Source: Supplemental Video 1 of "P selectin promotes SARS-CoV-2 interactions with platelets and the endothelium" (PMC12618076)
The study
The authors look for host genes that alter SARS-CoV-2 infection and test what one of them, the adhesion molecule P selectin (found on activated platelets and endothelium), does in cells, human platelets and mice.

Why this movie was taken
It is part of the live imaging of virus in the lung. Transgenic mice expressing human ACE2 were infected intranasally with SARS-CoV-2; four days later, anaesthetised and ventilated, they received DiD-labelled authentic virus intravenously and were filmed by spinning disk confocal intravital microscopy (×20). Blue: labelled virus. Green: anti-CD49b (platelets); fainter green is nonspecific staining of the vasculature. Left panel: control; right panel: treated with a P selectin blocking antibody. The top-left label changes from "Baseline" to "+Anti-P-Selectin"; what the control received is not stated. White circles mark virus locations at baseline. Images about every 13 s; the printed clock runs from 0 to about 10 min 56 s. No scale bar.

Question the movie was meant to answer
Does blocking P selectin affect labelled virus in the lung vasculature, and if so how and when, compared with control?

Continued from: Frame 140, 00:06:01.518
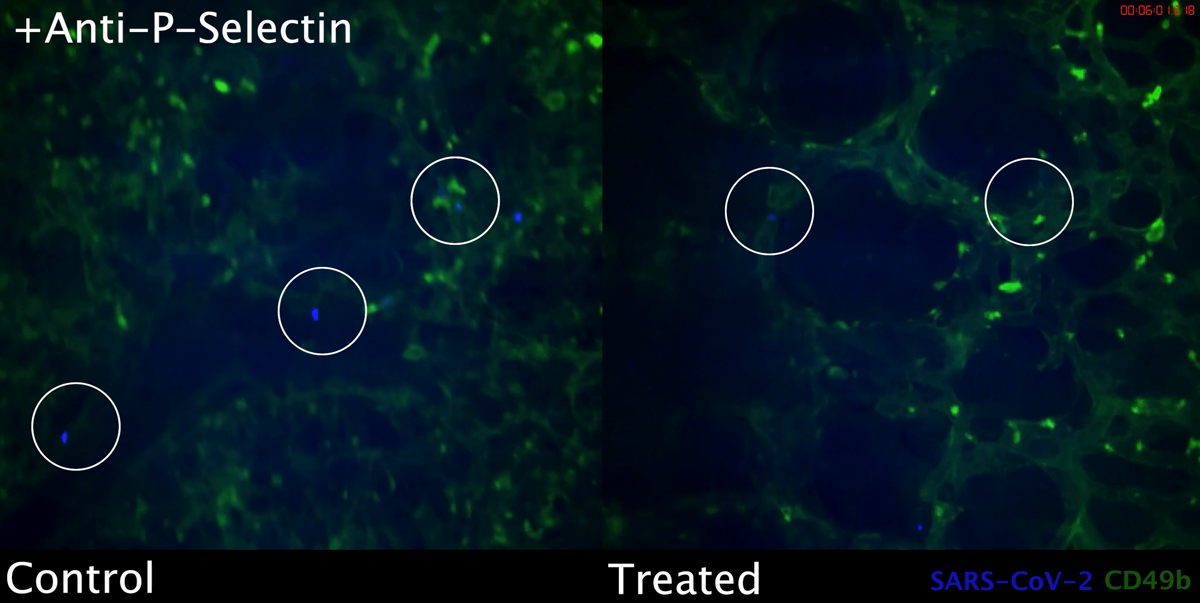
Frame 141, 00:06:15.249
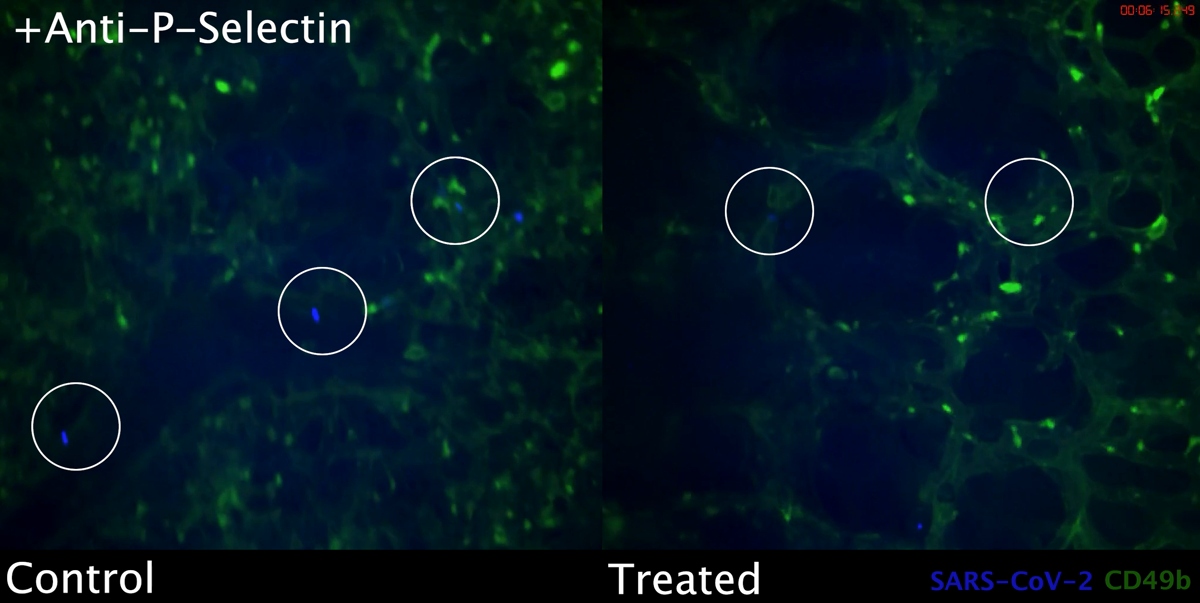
In the control lung, a large, bright CD49b-positive body lodges or slows within one 13 s step, beside a ring-outlined cell that was already there. It is far larger than the single platelet-like bodies nearby, so it is probably a platelet aggregate or a leukocyte. Its arrival shows that sizeable bodies also come and go in the control; turnover of CD49b-positive cells is therefore not a sign of the blockade. Only one of the two small bodies just upstream or downstream of the platelet-associated deposit remains, yet the platelets flanking that virus keep their arrangement. All three control deposits and the late arrival hold.

In the treated lung, the large clump stays lodged while a compact body appears along the vascular band leading away from the original site. Platelet-like bodies at that site shift slightly without any virus returning. The faint second deposit and the spot at the field's edge persist, so no further virus has been released here.

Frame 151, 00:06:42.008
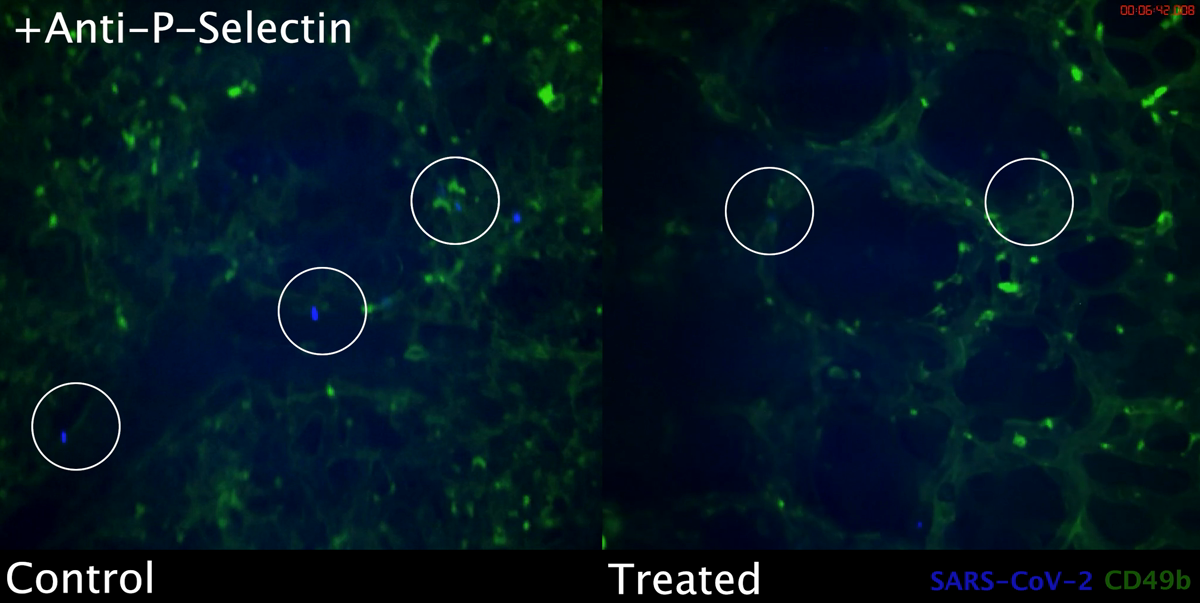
In the control lung, the large CD49b-positive body is only loosely held at first, then catches against a neighbour. By 6:28 it has moved about one body length to touch the ring-outlined cell, changing from a smooth oval to an angular shape, and it stays there at 6:42. A deforming leukocyte or platelet aggregate probably adhered to that cell or jammed behind it in the same vessel; contact alone cannot separate these. All three control deposits and the late arrival stay put, with platelets still flanking the platelet-associated one.

In the treated lung, the long-resident CD49b-outlined cell is creeping, not leaving. It moves along the alveolar rim by about a third of its length over these 27 s while contracting into a more compact body, as a crawling leukocyte would, although slow passive squeezing along a capillary could look the same. The small platelet-like bodies at the original virus site thin out by 6:42 and no virus returns. The large clump reshapes as small bodies gather just upstream or downstream. The second deposit is again barely detectable, as at 5:35, so this is not yet evidence of release; the edge spot holds.

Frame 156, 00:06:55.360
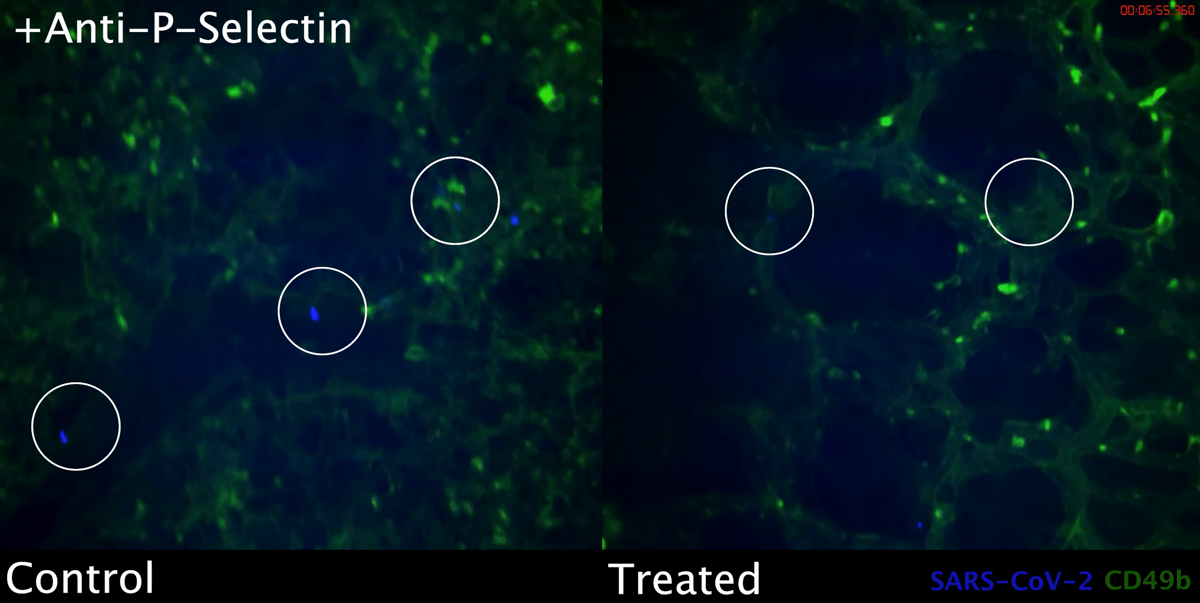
Platelet-like cells are redistributing through the treated lung's vessels. The compact bodies that sat between the original virus site and the large clump have gone within one 13 s step, so they were only slowed or loosely attached, while the clump itself stays wedged or firmly adherent. Several new bodies appear along the vascular band approaching the original site, and a large, bright one now lies farther along the alveolar wall where a smaller body was seen before. This may be the smaller body moved on and joined by others, or a fresh aggregate or leukocyte. Ongoing slowing under the antibody suggests blood still perfuses this region and that P selectin is not needed for all of this retention.

No virus returns to the vacated sites. The second deposit remains just detectable, which supports reading its dimming at 6:42 as focus or detection limits rather than release, and the edge spot holds.

In the control, all three deposits and the late arrival stay, although a platelet-like body below the central deposit has left.

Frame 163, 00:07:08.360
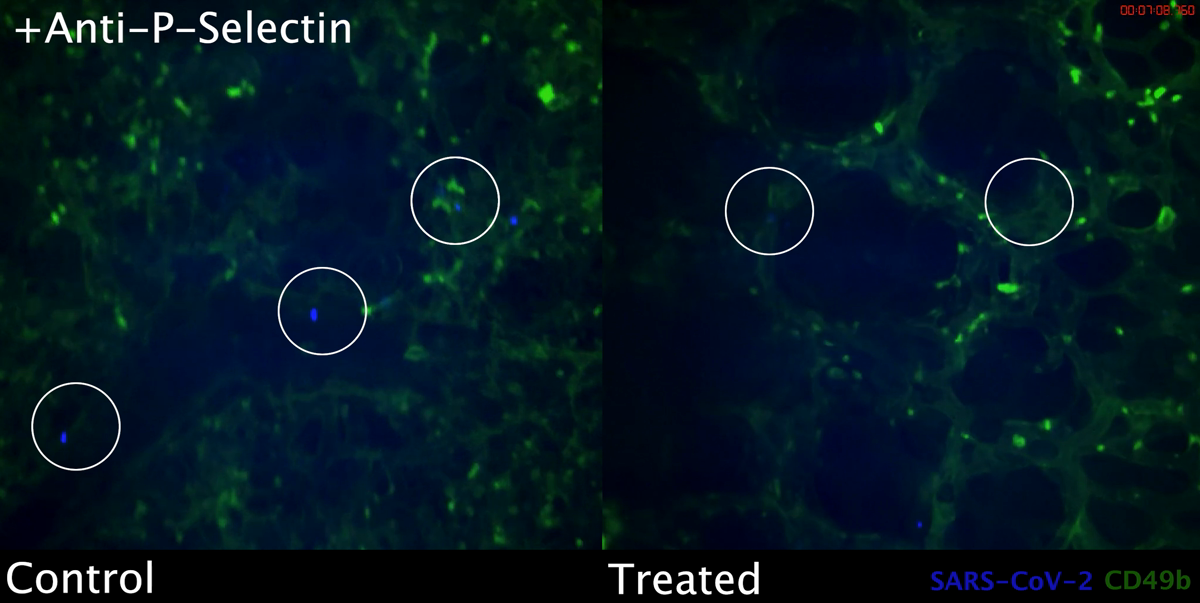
A bright CD49b-positive clump in the treated lung, lodged in the alveolar walls well beyond the original virus site, loosens within one 13 s step. Its two main pieces, joined end to end at 6:55, are separate again, as they were at 6:28; one keeps its rod shape, the other turns irregular, and several small bodies lie around them. The clump is therefore probably a few platelet aggregates or cells touching in one narrow vessel, repeatedly meeting and parting, rather than a single leukocyte. The pieces stay close together and are not swept off. Losing P selectin adhesion could loosen such contacts, but these pieces were already shifting, and integrin-fibrinogen bonds normally do most of the work between platelets. Blood flow alone could also have separated them.

Other platelet-like bodies still gather: below the compact, stationary body near the original site they form a longer, more continuous string along the vessel, and a few new ones appear by a neighbouring alveolus.

None of this brings virus back to the vacated sites. The second deposit is barely detectable and the edge spot holds. All three control deposits and the late arrival remain in place.

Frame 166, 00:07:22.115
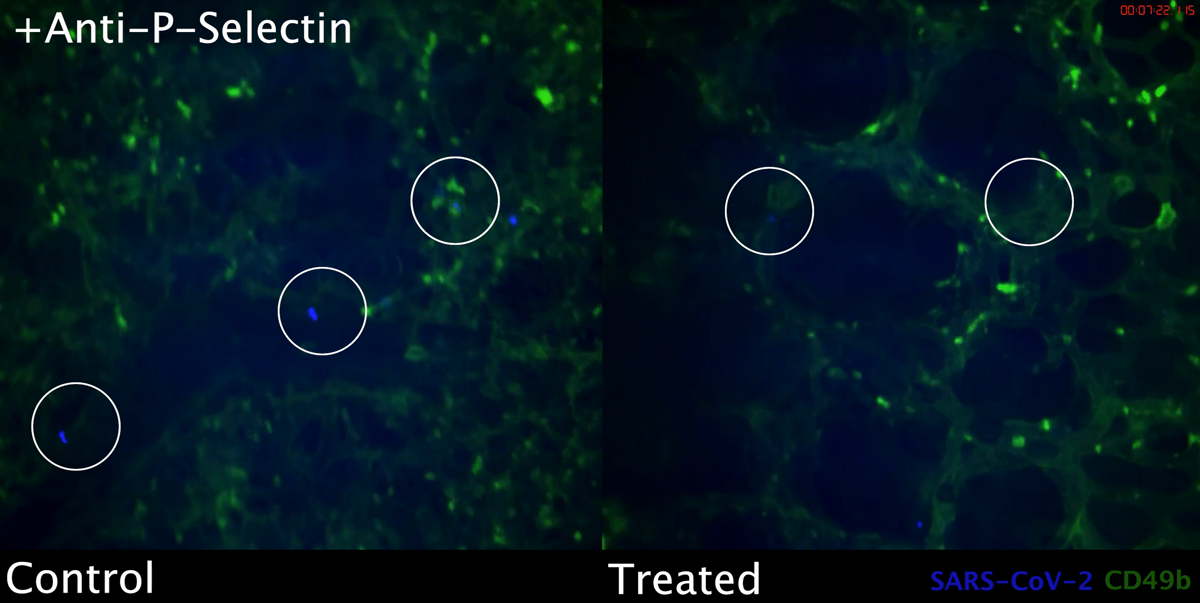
A larger CD49b-outlined cell has slowed or lodged in the treated lung, on the rim of an alveolus beyond the original virus site, where only a small body and a diffuse smear were seen 13 s ago. Its stained edge and dark centre suggest a leukocyte, perhaps an NK cell or one coated with platelets, rather than a single platelet. In other lung studies, leukocytes are held because they must deform to pass narrow capillaries as well as by endothelial adhesion (PMC7145899), so blockade need not prevent this. It sits across the same alveolus from the long-resident outlined cell.

The pieces of the clump that came apart are sorting themselves out: one small body has gone, while two brighter ones stay close together. That supports a loose aggregate or queue. The bright body beside the original site has also left and another appears at its edge, while the compact clump and the string below it stay lodged.

No virus returns to the vacated sites. The second deposit is slightly clearer, again arguing against release, and the edge spot holds. All control deposits and the late arrival remain; two stretch together, probably from tissue motion.

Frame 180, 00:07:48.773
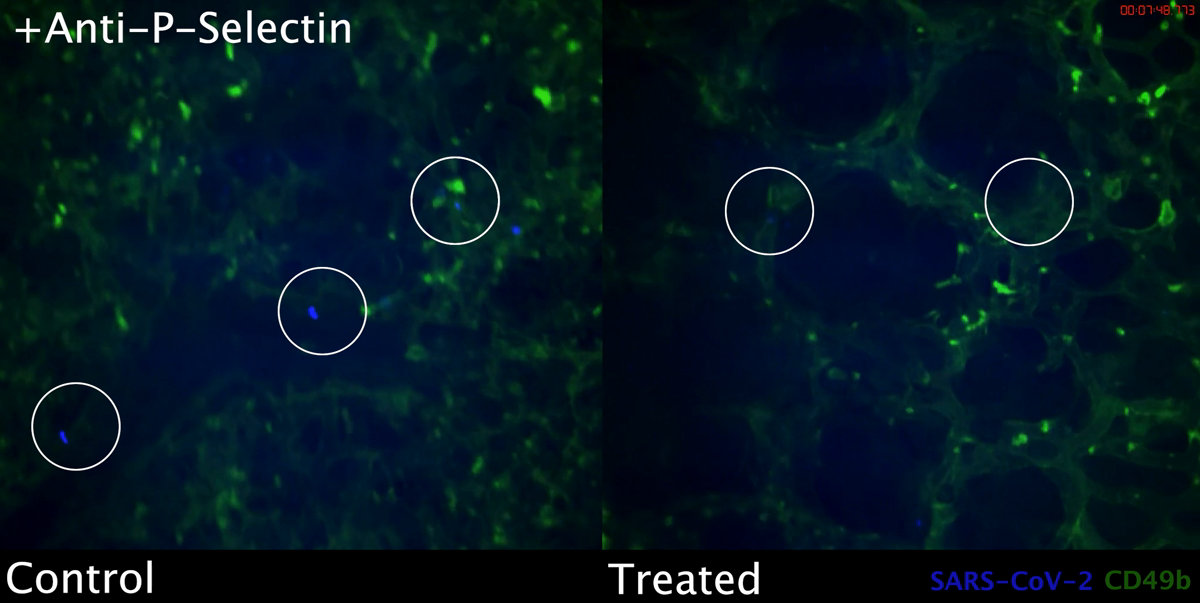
The leukocyte-sized cell that lodged on the alveolar rim by 7:22 is still there in the treated lung at 7:48, changing shape as it stays. Its clear ring fades to a blurred patch at 7:35 and then becomes an irregular outline, so it is probably deforming or turning in a narrow vessel rather than passing. The long-resident outlined cell stays on the other side of the same alveolus. Two cells held for this long under the antibody fit mechanical stalling or adhesion other than through P selectin, provided the block is effective.

The platelet-like string below the compact clump thickens and branches by 7:35, then resolves into several closely spaced bodies by 7:48. Again this suggests a loose aggregate or queue, while the clump itself stays lodged. No virus returns to the vacated sites; the second deposit and the edge spot persist faintly.

In the control, a platelet-like body overlapping the platelet-associated virus at 7:22 is gone by 7:35, and one of the two flanking bodies becomes larger and brighter by 7:48, by clumping or new arrival, without dislodging the virus. The late arrival moves about its own width, so it is retained but not rigidly fixed. The other two deposits hold.

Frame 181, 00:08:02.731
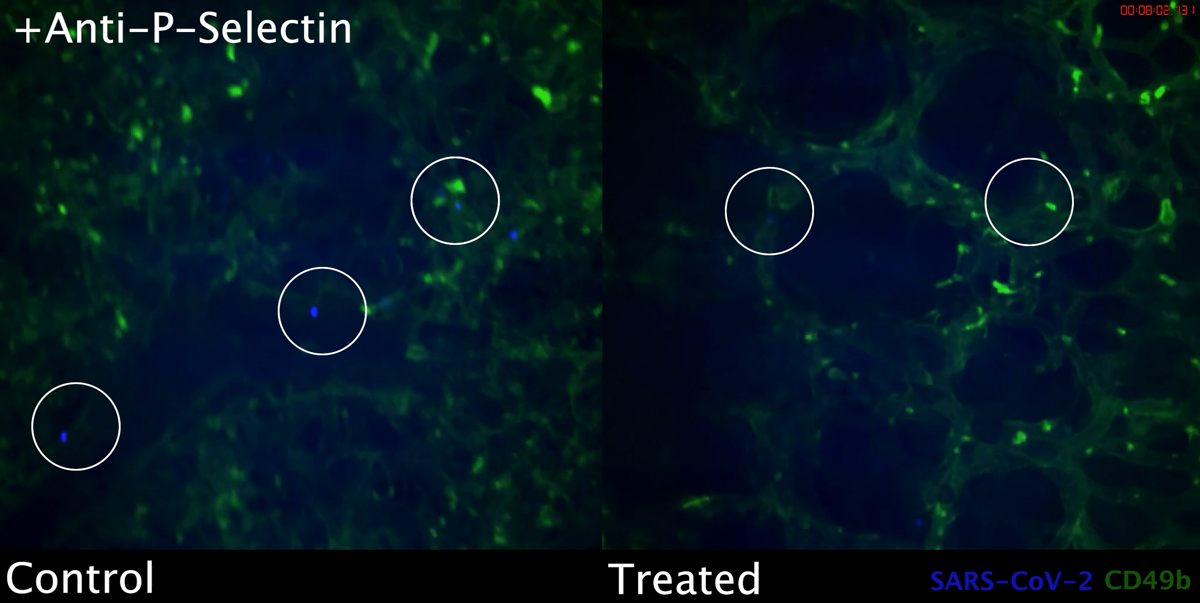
A platelet-like cell slows or lodges at the treated lung's original virus site, yet no virus comes with it. A bright, short CD49b-positive rod, absent 13 s earlier, now lies inside that site, so the vessel there probably still receives blood and can still hold cells for a moment under the antibody. The empty site is therefore unlikely to reflect a vessel that has simply shut down or drifted out of focus.

The string below the compact clump loses several of its separate bodies while a short, curved remnant stays, again fitting a loose aggregate or queue that sheds members; the clump itself remains lodged. The more recent CD49b-outlined cell loses its clear ring and becomes patchier in the same place, so it has probably deformed or turned, while its neighbour holds.

The second treated deposit and the edge spot persist faintly. All three control deposits hold, two losing their shared stretching, and the late arrival creeps slightly again.

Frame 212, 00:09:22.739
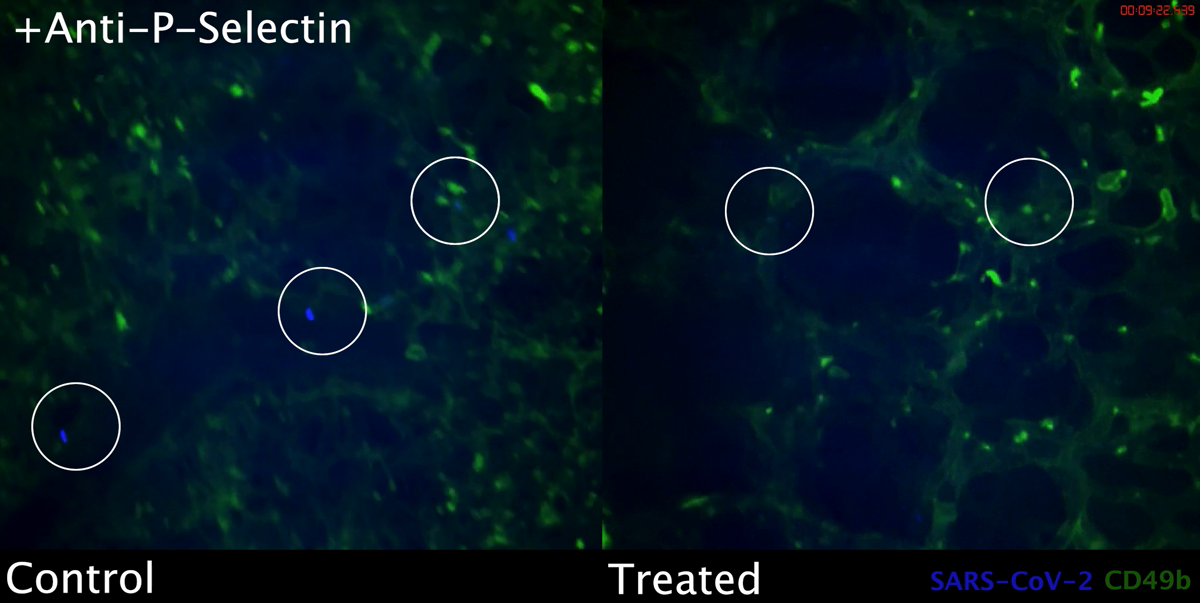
The treated lung's capillaries keep carrying and briefly holding CD49b-positive cells, but virus stays absent from the original site for another 80 s. The rod there lasts at least 13 s and is gone by 8:29; several small, probably platelet-like bodies then come and go. The site therefore still seems able to hold passing cells under the antibody, without recapturing virus.

The patchy leukocyte-sized cell regains a stained outline by 9:22 in almost the same place. This supports deformation or rotation while it was stalled, although replacement is possible. Below the original site, the clump compacts, elongates and then curves without leaving, while the string beneath it fades or disperses. The second treated deposit and the edge spot remain only barely detectable.

In the control, all three deposits and the late arrival are retained, with the central one creeping slightly. The platelet-associated virus and the late arrival both dim by 9:22, perhaps from focus, so dimming alone is not release. Platelets beside the former separate into smaller bodies without carrying it away.

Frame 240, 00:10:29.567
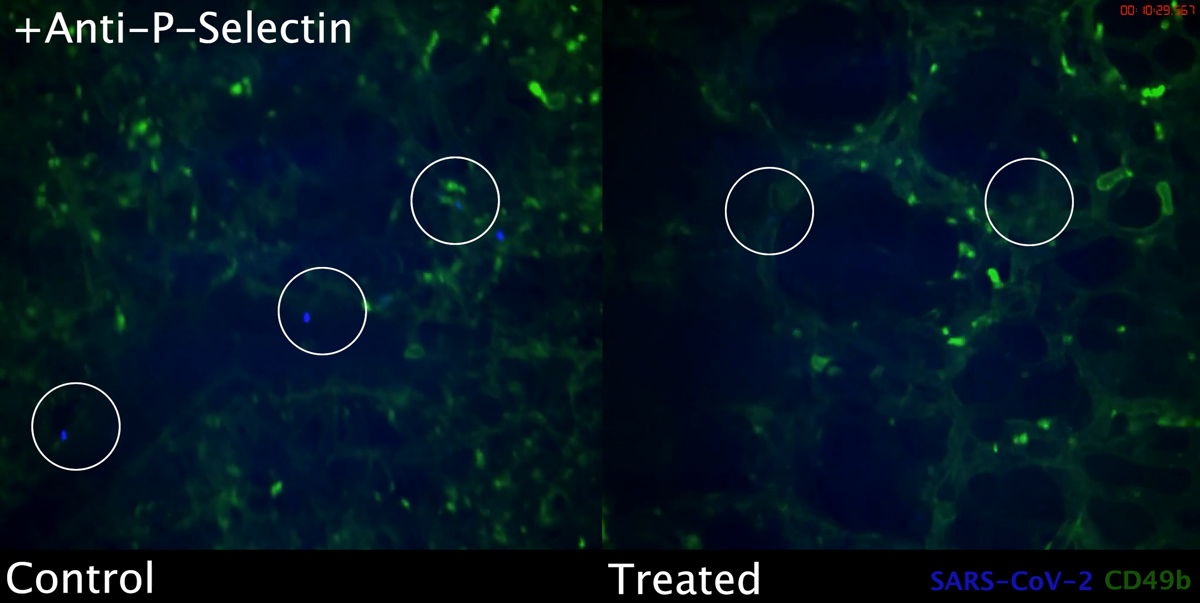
The vessels in the treated lung still catch and release CD49b-positive cells at the original virus site, but no virus settles there. Small platelet-like bodies brighten into a curved pair by 9:49 and are gone by 10:02. A short rod then lies on another part of the alveolar rim at 10:16 and is gone by 10:29. More than eight minutes of recording after the antibody label appeared, cells are still briefly held here, but recapture of virus is not seen. That holding is independent of P selectin only if the block is effective, which nothing in the movie reports.

The two outlined, leukocyte-like cells remain, now elongated along the capillaries, as expected of cells squeezed in narrow vessels; the longer-resident one has become a thin rod that still inches along the alveolar rim. The lodged clump also stays, while bodies below it gather at 10:02, loosen, and give way to a bright rod. The second deposit is barely detectable; the edge spot is lost from view after about 10:02, so its fate is uncertain.

In the control, all three deposits remain, the platelet-associated one faintly. The late arrival creeps, mostly by 9:35, and is clear again, supporting focus as the cause of its earlier dimming.

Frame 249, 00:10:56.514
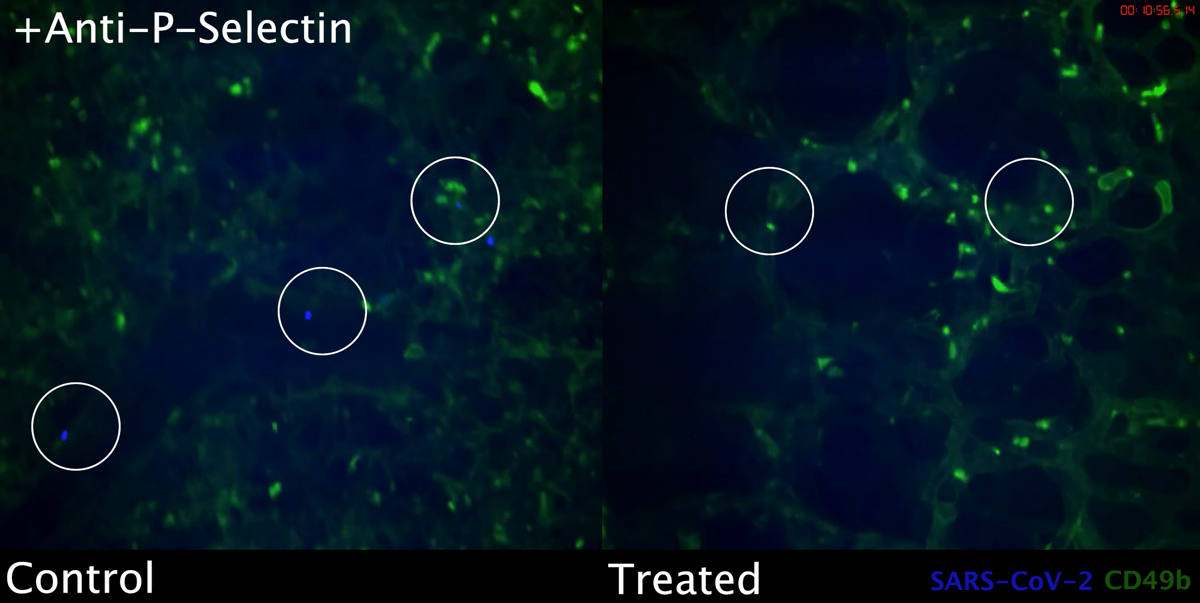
The treated lung ends as it has been for six minutes: its vessels still hold passing CD49b-positive cells, but no virus returns to the original site. One small, platelet-like body reaches the site's edge by 10:43, and several lie within it by 10:56, so blood probably still delivers cells there. The lodged clump bends from a wedge into a crescent without leaving, the bright rod below it gives way to separate bodies, and the two outlined, leukocyte-like cells stay beside their alveolus. A platelet-like body settles at the second deposit by 10:43 and brightens; virus there is no longer clear, so its final fate is unresolved.

All three control deposits remain, the platelet-associated one clearer again, while the late arrival creeps on its own.

Overall, one deposit left soon after P selectin blockade and the other faded in place, while the control's stayed. This fits P selectin helping to retain virus, perhaps by bridging it to platelets or endothelium. But one release cannot exclude a flow effect, a disturbance at the injection or chance, and other virus was still caught for minutes in the treated lung.

